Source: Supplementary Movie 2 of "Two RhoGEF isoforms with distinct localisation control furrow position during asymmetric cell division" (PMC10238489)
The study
The authors film live neuroblasts (neural stem cells) from third-instar Drosophila larval brains. These divide asymmetrically into a large neuroblast and a small ganglion mother cell (GMC). The study asks how Rho1, the GTPase that drives the contractile ring, is controlled during cytokinesis by two splice isoforms of its activator Pebble (Pbl), Pbl-A and Pbl-B. Pbl-B carries extra sequence encoded by exon 8.

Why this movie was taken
To follow each isoform through cytokinesis, next to RacGAP50C, a centralspindlin component known to interact with Pbl-A. Three panels, one neuroblast each: VenusFP::RacGAP50C (left), GFP::Pbl-A (middle), GFP::Pbl-B (right); both Pbl fusions are driven by the pbl promoter. Each panel shows one fluorescent protein in greyscale, apparently inverted, so darker means more signal. Spinning-disk maximum projections, one every 20 s. Clock is min:sec from anaphase onset (start of sister chromatid separation); the file runs from 01:40 to 06:20. Scale bars 5 µm.

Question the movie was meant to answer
Where is each of the three proteins during cytokinesis, when does its location change, and do the two Pbl isoforms behave alike or differently?

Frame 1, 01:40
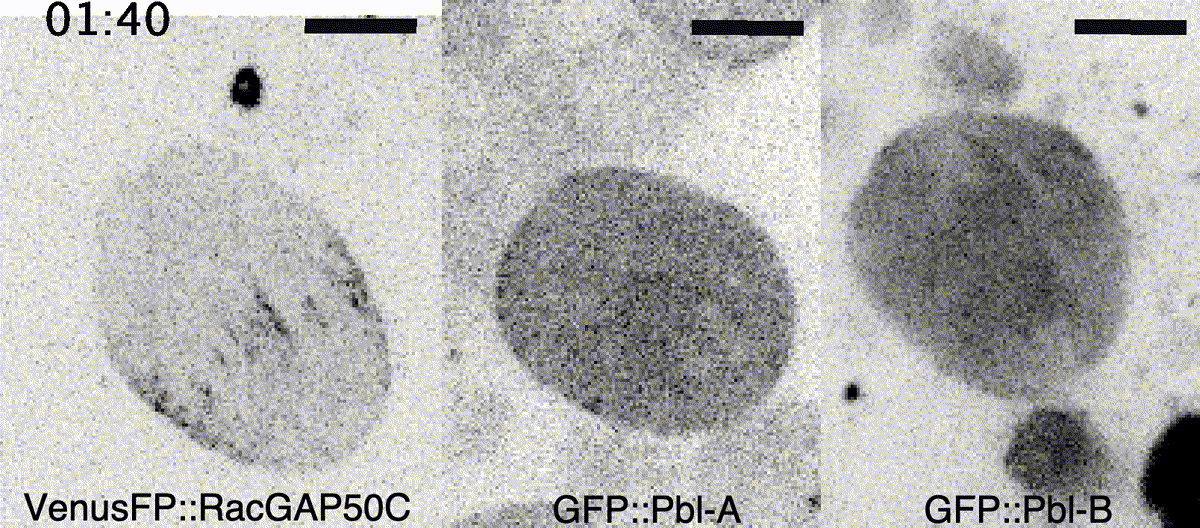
These neuroblasts are in anaphase, choosing where to cut, and centralspindlin has reached the division plane before either Pebble isoform is clearly concentrated there. Centralspindlin, a complex of RacGAP50C and the kinesin Pavarotti, bundles antiparallel microtubule plus ends. In other work, RacGAP50C also binds Pbl, the RhoGEF that loads Rho1 with GTP at the equatorial cortex; active Rho1 then drives formin-based actin assembly and myosin II activation to build the ring. In neuroblasts the furrow is displaced basally, giving a large stem cell and a small GMC.

VenusFP::RacGAP50C already forms short streaks across the elongated cell, both in its interior and in clusters near the two opposite edges. These probably mark overlapping plus ends of central-spindle and peripheral microtubules. GFP::Pbl-A and GFP::Pbl-B are both mostly cytoplasmic and alike at this stage: each is somewhat denser toward the cell centre, by roughly 15%, with no equatorial cortical band. That core may be protein held loosely in the spindle region, or simply the thicker middle of the cell. No cell shows a deep furrow, although the Pbl-B cell tapers toward one end, perhaps its future GMC side.

The test is whether both isoforms follow centralspindlin, or whether exon 8 sends Pbl-B elsewhere. Because these are separate cells, probably with different contrast, location and timing are more comparable than darkness.

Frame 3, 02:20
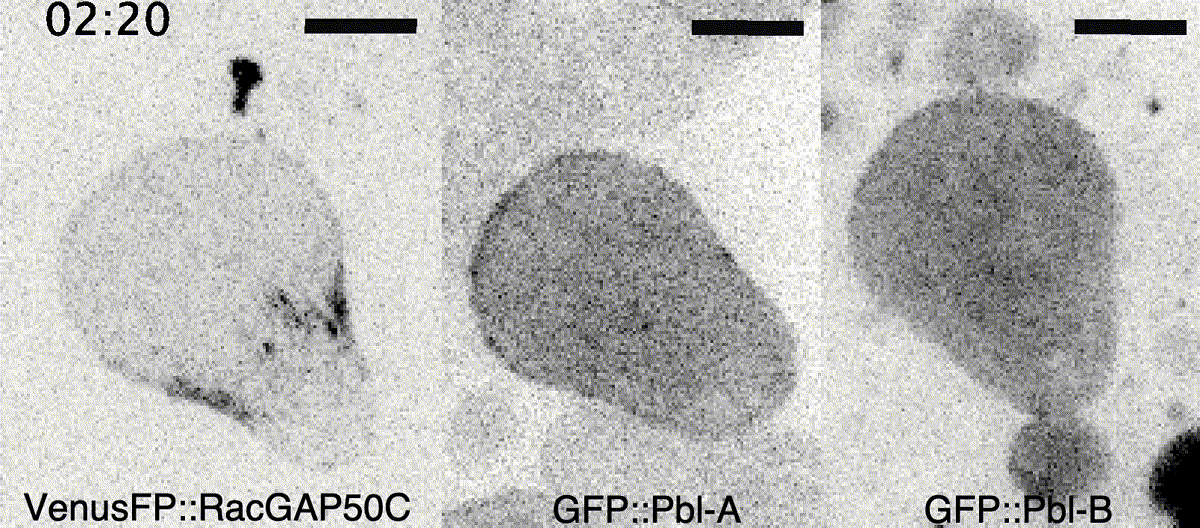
All three neuroblasts are now turning asymmetric: the basal side narrows into a future GMC while the other side rounds up as the large neuroblast. Two processes probably combine here. In other neuroblasts myosin leaves the apical cortex first, so that side expands and pushes the furrow basally (PMC10331462), while actomyosin under Rho1 tightens the zone below; this movie shows the shape but neither myosin nor Rho1. No furrow is deep yet. Centralspindlin tightens with it. VenusFP::RacGAP50C's scattered peripheral streaks merge into denser clusters at the cortex on both flanks of the narrowing region, with other streaks still inside. The peripheral microtubule bundles are probably being gathered there by Pavarotti and cortical ingression.

GFP::Pbl-A does not yet mirror this pattern. It stays largely cytoplasmic, but by 02:20 a thin, patchy rim appears, clearest around the future neuroblast cortex and fainter along one flank. This may be early membrane recruitment, known for human Ect2 as Cdk1 activity falls (PMC5177604), but it rests on one frame. GFP::Pbl-B remains diffuse, without a convincing rim or band. So shape change begins before either isoform is strongly concentrated at the furrow; low, undetected amounts of Pbl could suffice.

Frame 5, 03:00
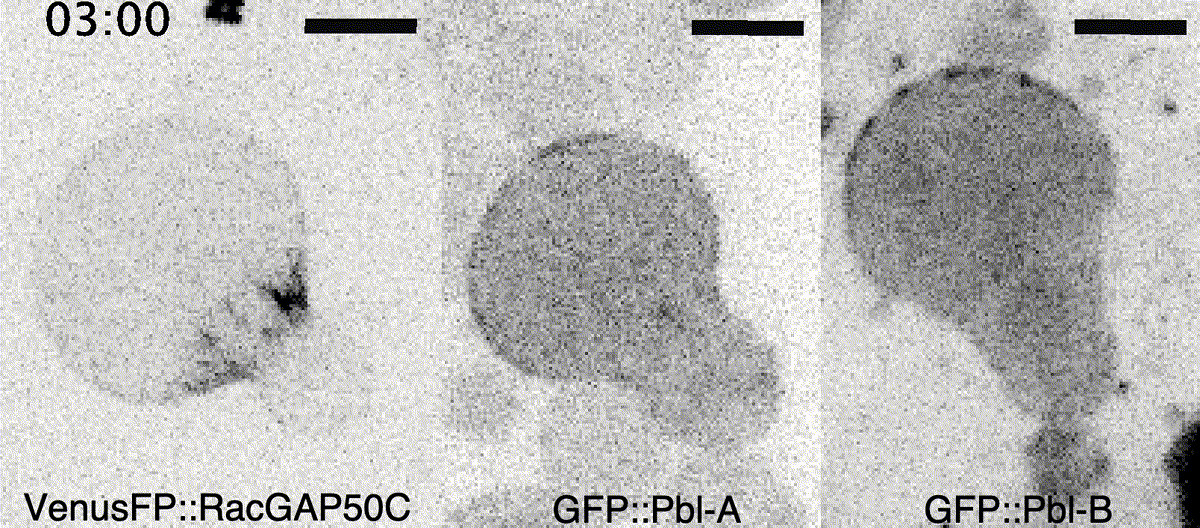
The furrow now ingresses in earnest, and centralspindlin compacts along with it. VenusFP::RacGAP50C first lines up as roughly parallel streaks spanning the division plane, then draws into a narrower band, densest at one furrow edge. This fits antiparallel bundles being gathered as the ring closes. The Pbl-A cell develops a clear notch and a GMC bud, while the Pbl-B cell narrows into a long taper.

Pbl-B is now leaving the cytoplasm for the membrane. GFP::Pbl-B shows a patchy rim from 02:40, still present at 03:00, along the neuroblast cortex opposite the GMC rather than at the furrow. Falling Cdk1 activity probably frees its lipid-binding C-terminus, though membrane folds could exaggerate the patches. Pbl-A's rim persists but is faint and variable; a weak spot inside the cell near the division plane at both times may be early midzone recruitment. Neither isoform yet matches centralspindlin's band, so a difference between them remains unproven.

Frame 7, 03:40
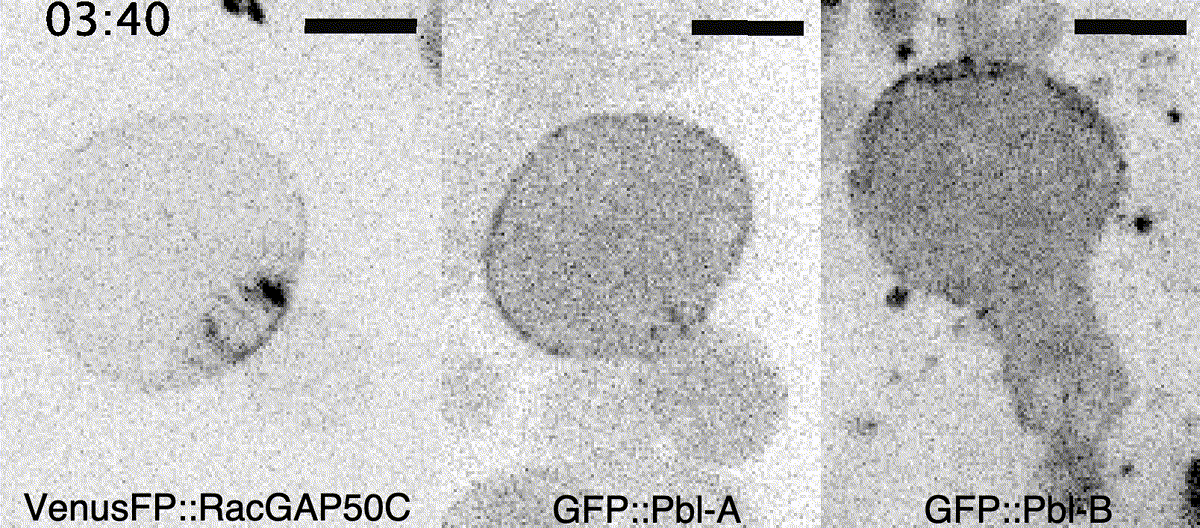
The two Pebble isoforms now begin to part ways: Pbl-A joins centralspindlin at the closing furrow, while Pbl-B accumulates mainly on the neuroblast membrane. VenusFP::RacGAP50C shrinks from a broad set of streaks into a compact, ring-like array with one dense cluster, as expected if constriction gathers the microtubule bundles and the centralspindlin at their plus ends.

GFP::Pbl-A's weak midzone spot sharpens by 03:20 and becomes a small group of puncta at the GMC neck by 03:40, supporting the earlier hint of midzone recruitment. RacGAP50C binding probably holds it there, keeping Rho1 activation focused at the ring. Its rim also becomes more continuous around the rounding neuroblast, so Pbl-A occupies two sites.

GFP::Pbl-B's patchy rim strengthens over the pole opposite the GMC and spreads down the flanks. A few specks near its neck at 03:40 are not a convincing band. This cell's neck is still wide, however, so later recruitment remains possible.

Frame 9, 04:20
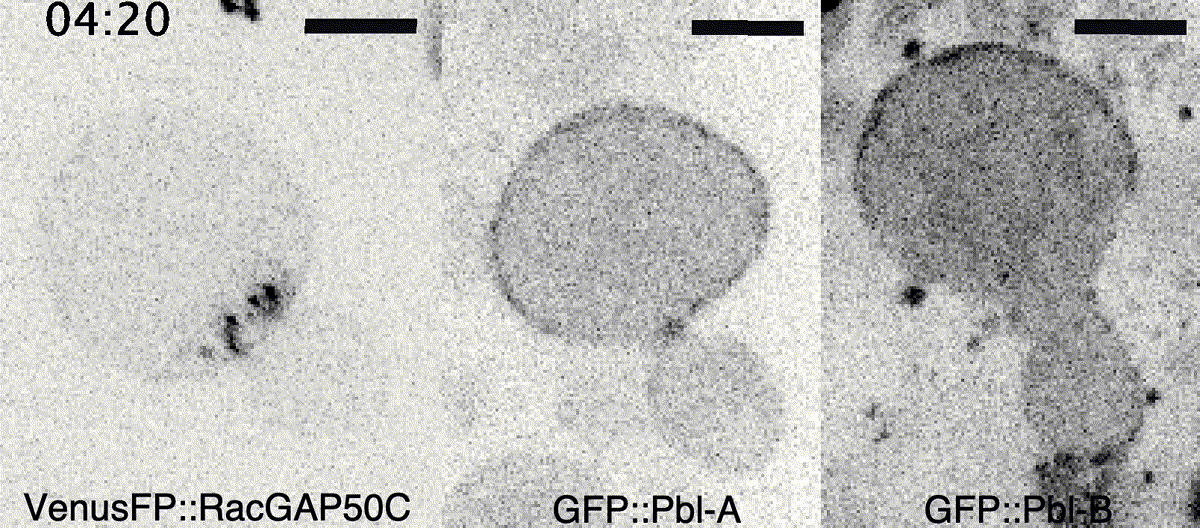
The ring keeps closing, and the difference between the isoforms holds: Pbl-A gathers with the midzone while Pbl-B stays mainly on the neuroblast membrane. VenusFP::RacGAP50C's open loop flattens by 04:20 into a row of dense clumps across the division plane. The row is no shorter than the loop was wide, about 4 µm, but its depth along the spindle axis falls from about 2.2 to 1.5 µm. This probably reflects plus-end overlaps shortening and bundling, or the ring turning edge-on, more than a large drop in diameter.

GFP::Pbl-A's scattered puncta draw together into one compact focus at the narrow GMC neck, as expected if it is held on the converging centralspindlin. Its neuroblast rim persists, and the GMC rim is much weaker.

GFP::Pbl-B's neuroblast rim is heavy and patchy at 04:00, then becomes smoother and more continuous over the pole opposite the GMC at 04:20. The GMC rounds up and its neck narrows with only isolated Pbl-B specks and no visible band, so recruitment is not simply awaiting ingression, though this furrow lags behind the Pbl-A cell's. The dense patches beyond the GMC's far tip belong mainly to a neighbouring cell that has touched that tip since 01:40; a thin line on the GMC's own tip may be a little polar Pbl-B.

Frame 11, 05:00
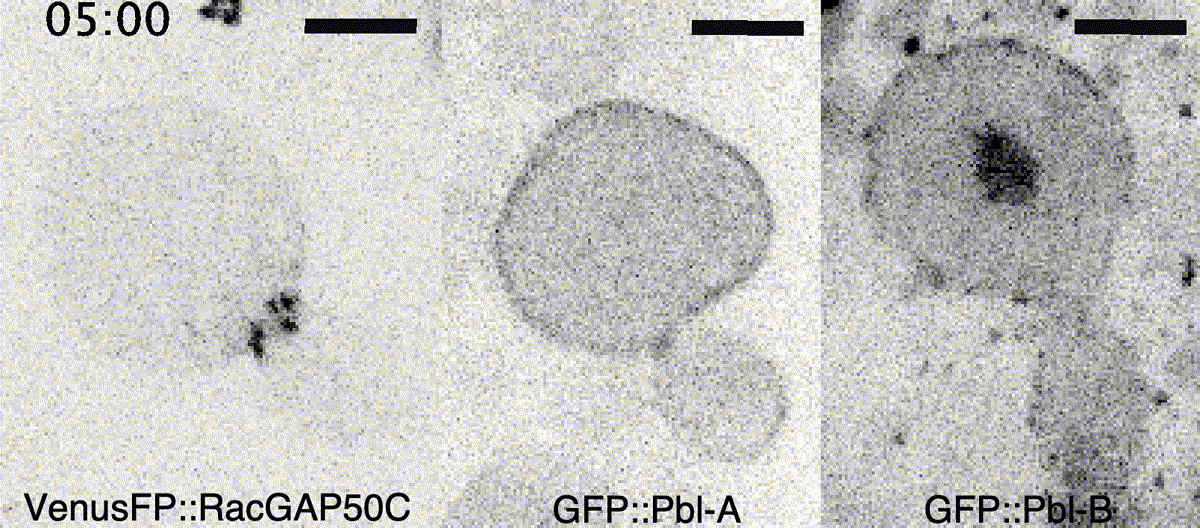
Pbl-B now leaves the membrane and enters what is probably the neuroblast's re-forming nucleus, while furrowing is unfinished. GFP::Pbl-B's rim is still strong on one flank at 04:40, when a faint central patch first appears. Twenty seconds later that patch is a dense, irregular mass, the rim is thin and broken, and the cytoplasm looks paler, as if both pools were being drained. Nuclear import would explain this, since Pbl and Ect2 are nuclear in interphase in other work; the compact shape could also mean binding to decondensing chromatin. A diffuse patch in the GMC may be its nucleus, but neighbouring material obscures it.

GFP::Pbl-A shows no nuclear signal, although its cell is further furrowed, so a simple lag in furrowing does not explain the difference; exit timing could still vary between cells. Pbl-A keeps its neuroblast rim, gains a faint GMC rim, and its neck focus weakens. RacGAP50C remains in compact clumps at the division plane, so centralspindlin persists there as Pbl-A's focus fades.

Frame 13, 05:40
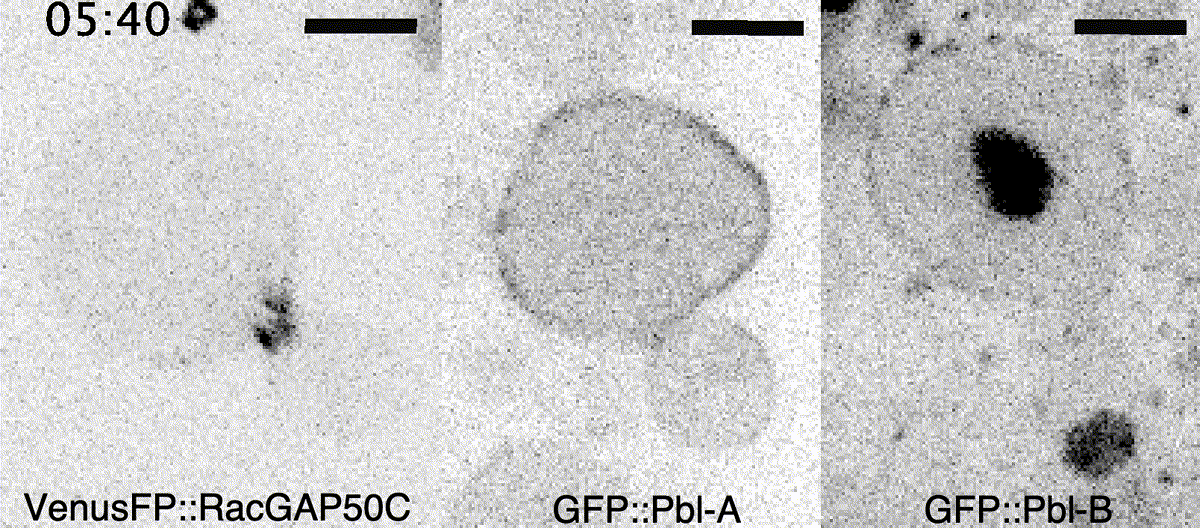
Both daughters now appear to draw Pbl-B into their re-forming nuclei, clearing it from cortex and cytoplasm. In the neuroblast, GFP::Pbl-B's irregular mass fills into a dense, smoother-edged body by 05:20; by 05:40 its outline has hardly changed but its edge is sharper and its dense part larger, while the rim fades to a trace and the cytoplasm pales. That favours ongoing nuclear import over simple membrane release. The GMC's patch stands out as a mottled body at 05:20 and sharpens into a compact one by 05:40, confirming the tentative nucleus; it lags and stays weaker, perhaps because this daughter has less Pbl-B to import or rebuilds its nucleus later.

GFP::Pbl-A still holds the neuroblast membrane with no nuclear signal, so the isoforms now differ in how they leave the cortex as well. Exon 8 may promote import, or membrane binding may retain Pbl-A. Its neck focus drops to about half its 04:20 strength but is still detectable, while VenusFP::RacGAP50C's separate clumps draw into one tighter cluster about 2 µm across, probably an early midbody. Pbl-A at the neck therefore need not scale with centralspindlin, although these are different cells and a slight focus change could dim so small a spot.

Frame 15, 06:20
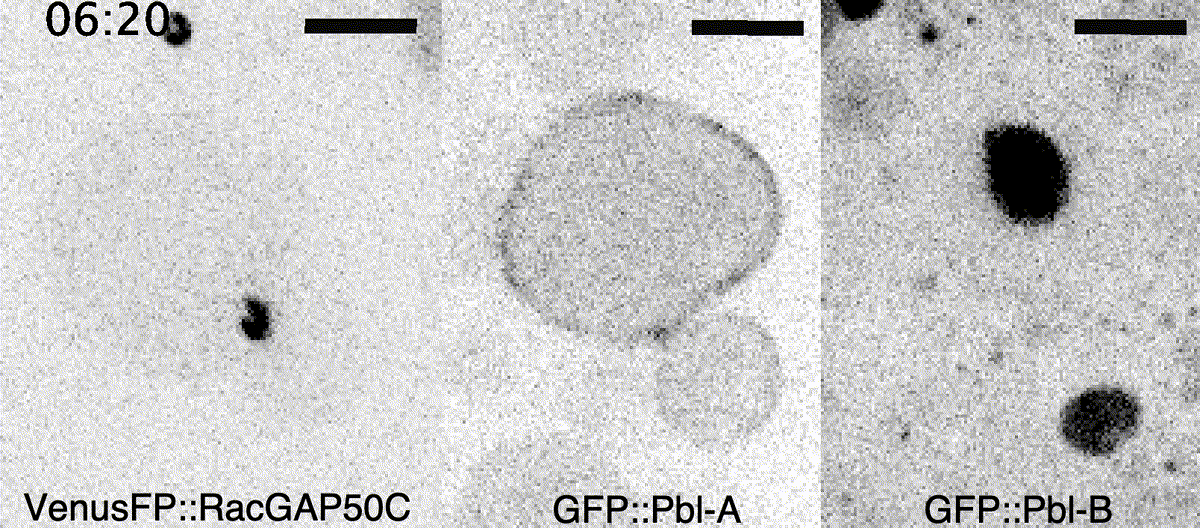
Pbl-B finishes its move from membrane to nucleus as the midzone collapses into what is probably a midbody. GFP::Pbl-B's last rim is gone by 06:00. The neuroblast nucleus rounds out and enlarges slightly by 06:00, though its saturated signal hides any further import; the GMC nucleus also becomes denser and smoother by 06:00, then holds steady to 06:20, suggesting its later import is levelling off. VenusFP::RacGAP50C draws from loose clumps into one body about 2 µm long, as expected if the ring has nearly closed around the last microtubule bundles; abscission is not shown.

GFP::Pbl-A keeps its neuroblast rim and a faint GMC rim, still with no nuclear signal. A compact neck spot stands out again at 06:00, about as strong against the cytoplasm as at 04:00, so some Pbl-A probably stays with, or returns to, centralspindlin. The Pbl-A image at 06:20 repeats the one at 06:00, so it says nothing about the last 20 s.

Thus, in these cells, Pbl-A shares the midzone with RacGAP50C and the membrane, whereas Pbl-B goes to membrane, then nucleus, without a clear midzone phase. Exon 8 may weaken centralspindlin binding, but localization alone cannot prove it.

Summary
A neuroblast divides unequally by closing an actomyosin ring at a basally displaced site, where Pebble is thought to load Rho1 with GTP. In these cells centralspindlin marks the site first: VenusFP::RacGAP50C streaks lie across the division plane and at the cortex by 01:40, while both Pebble isoforms are mostly cytoplasmic, each slightly denser toward the cell centre. The cells taper by 02:20 and furrow clearly by about 03:00. RacGAP50C is gathered into a band, then clumps (04:20–05:00), and finally one compact body about 2 µm long, probably a midbody, by 06:20.

Pbl-A shows a faint rim from 02:20 and a weak midzone spot from 02:40, which becomes a neck focus by 03:40–04:20. The focus falls to about half by 05:20–05:40 but is strong again at 06:00, the last independent Pbl-A image, and the rim persists. Pbl-B reaches the neuroblast membrane by 02:40, mainly opposite the GMC. From 04:40 it leaves for what are probably the re-forming nuclei, first in the neuroblast, then the GMC. Abscission, Rho1 activity and myosin are not shown.

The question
The movie answers partly: it shows clear differences in location, but less certain timing. RacGAP50C stays at the division plane throughout, compacting from streaks (01:40) to one body (06:20). Pbl-A occupies the neuroblast membrane and the midzone; 04:20 shows both best. Pbl-B occupies the membrane (03:00, 04:20), with isolated specks near the neck but no convincing midzone band or focus, then accumulates in probable nuclei (05:00, 06:20), where Pbl-A is not seen up to 06:00. So the isoforms share membrane recruitment but differ at the midzone and in their exit. One cell per protein, different contrast and slower furrowing in the Pbl-B cell than in the Pbl-A cell limit timing comparisons; weak midzone Pbl-B could be missed. Neither the cause nor the effect on Rho1 is tested here.

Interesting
First, Pbl-B clears from the membrane at 04:40–05:20 while its neck is still about 3 µm wide. Nuclear import could end its contribution to Rho1 activation before the ring closes. The relocation is clear; its function is a guess. In the study's wild-type myosin movie, myosin also leaves the neuroblast cortex between about 05:00 and 05:40, which fits. Blocking import, or mutating candidate signals in exon 8, while imaging a nuclear-envelope marker and active Rho1 would test it.

Second, both isoforms mark the neuroblast membrane more strongly than the GMC membrane (04:20). This pool could drive contractility away from the ring. In another movie of this study, myosin spreads over the neuroblast cortex at 03:40–05:00 in a cell with only Pbl-B, but stays at the ring in one with only Pbl-A; that suggests Pbl-B's pool is the more active one, though each is a single cell. I am moderately confident. Ratio imaging against a membrane marker, with and without aPKC, would test whether polarity sets the bias.

Third, RacGAP50C is in place by 01:40, yet Pbl-A becomes obvious at the midzone only around 03:20, and its focus dips and returns while RacGAP50C persists. Their binding may be regulated in time, perhaps by Polo, which in other work phosphorylates RacGAP50C to recruit Ect2 (PMC6398982). Confidence in the late start is moderate, and in the dip low, because so small a spot can drift out of focus; two-colour imaging with timed Polo inhibition would test it.

